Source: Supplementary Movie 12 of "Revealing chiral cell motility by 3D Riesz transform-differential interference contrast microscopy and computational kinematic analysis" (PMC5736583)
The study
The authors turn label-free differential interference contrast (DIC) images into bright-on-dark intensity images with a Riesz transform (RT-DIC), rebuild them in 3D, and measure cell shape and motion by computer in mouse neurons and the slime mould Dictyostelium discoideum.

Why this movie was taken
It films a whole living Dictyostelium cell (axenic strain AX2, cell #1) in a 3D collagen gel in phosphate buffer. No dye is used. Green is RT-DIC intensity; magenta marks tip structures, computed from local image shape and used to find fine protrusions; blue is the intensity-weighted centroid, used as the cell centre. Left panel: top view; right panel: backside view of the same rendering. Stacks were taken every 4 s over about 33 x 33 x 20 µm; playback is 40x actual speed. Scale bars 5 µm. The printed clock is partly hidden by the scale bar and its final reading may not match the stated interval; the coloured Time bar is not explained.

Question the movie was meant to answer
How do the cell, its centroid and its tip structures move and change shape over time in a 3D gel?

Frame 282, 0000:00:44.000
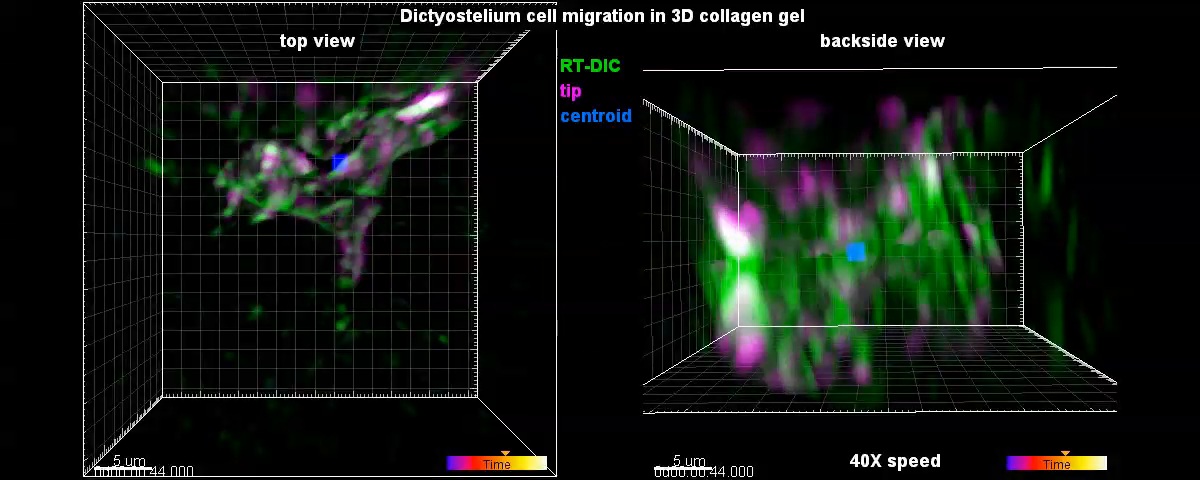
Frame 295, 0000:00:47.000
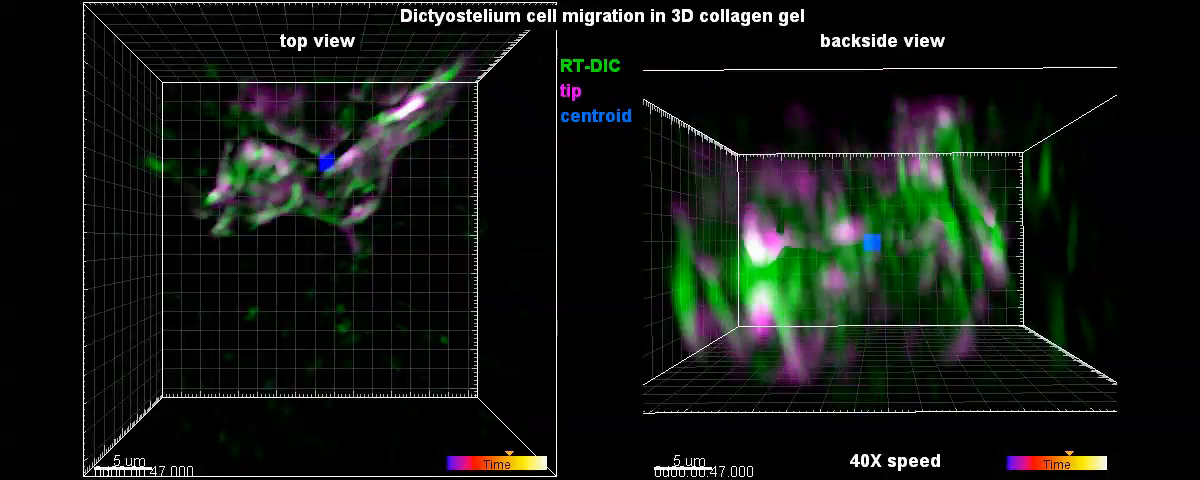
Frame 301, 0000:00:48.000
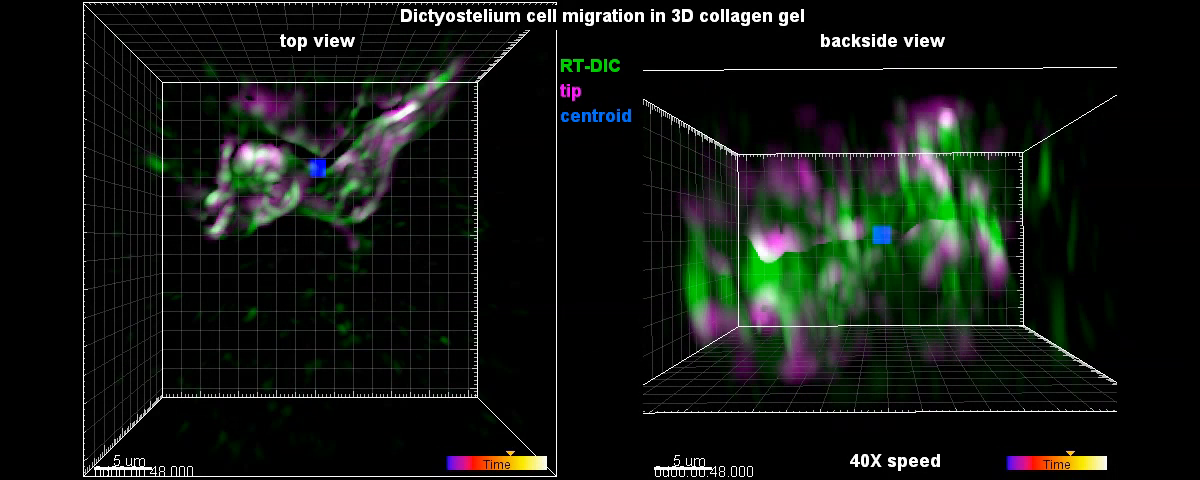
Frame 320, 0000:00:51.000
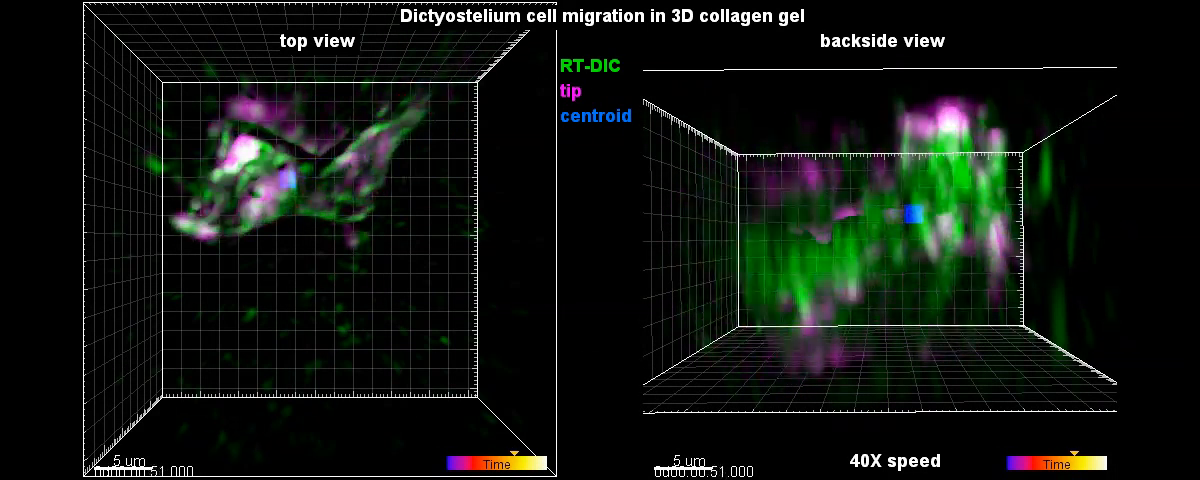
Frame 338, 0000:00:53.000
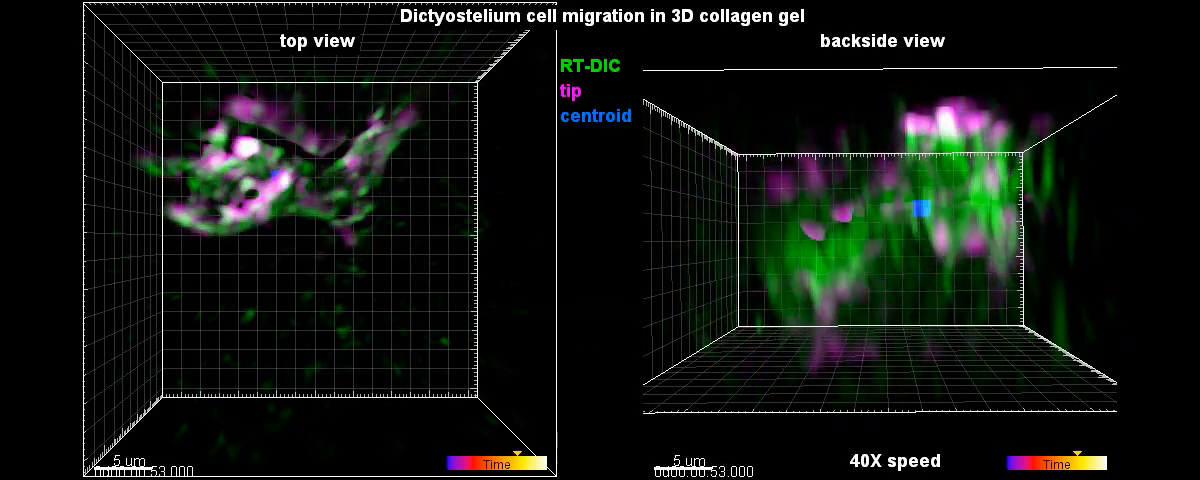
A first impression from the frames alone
Release of the rear is followed within a few stacks by loss of the dominant front, not by its advance. Seen: the tail gives way at 44-47 s, losing about 3 µm, and a nearby speck springs back. The streak in the lobe then slips and dims at 47-48 s. The lobe, dominant for much of the movie, withdraws about 4 µm by 51 s while the arm enlarges. The simple expectation is that rear release lets the leading front advance. Inference: the cell acts as a three-point tethered body, so losing one anchor shifts tension onto the lobe contact and breaks it, leaving the arm as front by default. Polarity would then be chosen by which contact survives. This is one event, so the causal link is open.

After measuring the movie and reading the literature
Amoeba swaps fronts; tail release unproven as trigger
In one slime-mould cell in a collagen gel, the last fast shrinkage of the tail came shortly before the one front exchange seen, but the winning arm was already growing and the losing lobe advanced a little further before withdrawing, so the order fits two competing protrusions better than a front that failed because the tail let go.

Cause cannot be tested in this movie: it holds one front exchange in one unlabelled cell, with no marker of actin, signalling or force, and no independent 3D cell to compare.

A Dictyostelium cell crawling through collagen holds a lobe to the upper right, an arm to the left and a shrinking tail below. The first reader saw the tail let go, then the lobe withdraw and the arm take over, and proposed that tail release overloaded the lobe's contact.

The main shape changes are real. The movie has about 75 distinct stacks and its clock advances about one unit per stack, so the episode lasts roughly 40 s. The tail loses about 3 um at stacks 44-47. The lobe shortens by about 6 um from its peak to stack 53, and the arm extends from about 10 to 16 um between stacks 47 and 56. Total signal stays nearly constant while one side loses and the other gains. Gel specks below the cell move outward after stack 44, mostly later, by stack 56.

The order does not fit the headline. The lobe's bright edge advances 1-3 um up to stack 46, during the tail loss, at all four thresholds, and only then withdraws. The arm was extending from about stack 20 and again from about 39. Arm gain and lobe loss run together within a stack or so. So the arm is not front by default after the lobe fails. Most earlier tail losses were followed by lobe gain, with one exception at one threshold.

Competition between two protrusions is the best explanation, about 60% likely. Arm and lobe speeds are anticorrelated, also before the exchange, at three of four thresholds; at the highest threshold the relation is weak. Tail speed does not predict later lobe speed, though that null has little power. Losing fronts in neutrophil-like cells likewise advance before they stall and retract (PMC10150694), and competing pseudopods have been modelled with Dictyostelium in mind (PMC12088397).

A trigger role for tail release is not excluded: it precedes the lobe's fast withdrawal by about 12-20 s. A common change in polarity is also possible. The authors' temporal smoothing blurs order to a couple of stacks, and the lobe tip lies near the edge of the volume.

The source text passages, Fig. 7 and Supplementary Fig. 8 do not report the event; they pool the motion of fine tips and set pseudopodia aside. Many branched cells, and laser cutting of tails against shuffled times, would be needed.

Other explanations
1. Tail release shifts load to the lobe contact and breaks it (first reader). About 15%. For: tail loss at 44-47 precedes the lobe's fast withdrawal (49-52) by roughly 3-5 stacks, 12-20 s; specks below the cell recoil after stack 44. Against: the arm was already growing, so it is not front by default; most earlier tail losses were followed by lobe gain; tail speed does not predict later lobe speed (lags +2 to +6, stacks 1-61: |r| up to 0.40, lowest shift fraction 0.07, at threshold 60 lag +6). This null has little power: the test finds the visible arm-lobe exchange, but there is one event. The one tail-lobe value below 0.05 runs the other way in time (threshold 50, lag -2, r = -0.45, fraction 0.04: lobe gain ahead of tail loss) and is not stable across thresholds. No contact or force was imaged.

2. Common cause: one change in polarity or contractility alters tail, lobe and arm. About 18%. For: signal exchange begins at stacks 45-47, inside the tail loss. Not separable from competition without a marker.

3. Lobe leaving the imaged volume, or display scaling. About 7%. For: lobe tip near the corner; arm bright and flat-topped in the backside view; stacks intensity-rescaled. Against: lobe-side backside signal falls (3126 at stack 47 to 1141 at 52) with its upper edge fixed (98-99) and lower edge changing little (322 to 303); the lobe is seen shortening.

4. Stage drift behind the speck movement. Unlikely: in a first, less strict tracking, specks on several sides moved in different directions (some false matches); the authors corrected xy drift.

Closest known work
Nearest: PMC10150694 (passages opened): HL60 cells in bifurcating channels. Same: two competing fronts; the loser keeps moving forward, slows, stalls late, then retracts; mechanical stretching proposed as the coupling. Differs: neutrophil-like cell, imposed obstacle, Cdc42 reporter, many cells. Left as new here: only the setting (one unlabelled Dictyostelium cell in collagen, no built fork) and the nearness in time to a tail loss.
PMC12088397 (passages opened): model of pseudopods competing for a finite actin pool, with Dictyostelium as example. Differs: chemotaxis model that ignores membrane tension and substrate.
PMC9395190 (passages opened): cells in 3D matrix with competing protrusion/retraction and matrix displacement; cites traction cycles of Dictyostelium on 2D. Differs: other, slower cells; no tail-triggered front loss in the passages read.
PMC6863396 (not opened, abstract only): membrane tension and rear retraction in 3D matrix.
PMC7465517 and PMC7725310 (not opened, abstracts): pseudopod order and kinetics.
No paper found in these searches that reports spontaneous tail release followed by loss of the leading front in 3D; the search covers titles and abstracts only.

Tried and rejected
First speck tracking over a wide window jumped onto the cell and neighbouring specks; replaced by stricter tracking, which kept few tracks left and right and includes repeats. Blue-centroid extraction failed in some top-view stacks (51, 52, 55); only its general move left was noted. Optical flow in lobe and arm was small and noisy and not relied on. Arm-lobe anticorrelation rechecked at four thresholds and without the exchange: it holds at 40-60 and is weak at 80, so it is support, not proof. My earlier count of tail losses at one threshold was replaced by the four-threshold count; one loss at threshold 60 goes against it. At threshold 80 the arm trace breaks up late (-11.9 um after stack 47), so late values there are unreliable. No test in the 2D movies was attempted because tails are too small in the file.

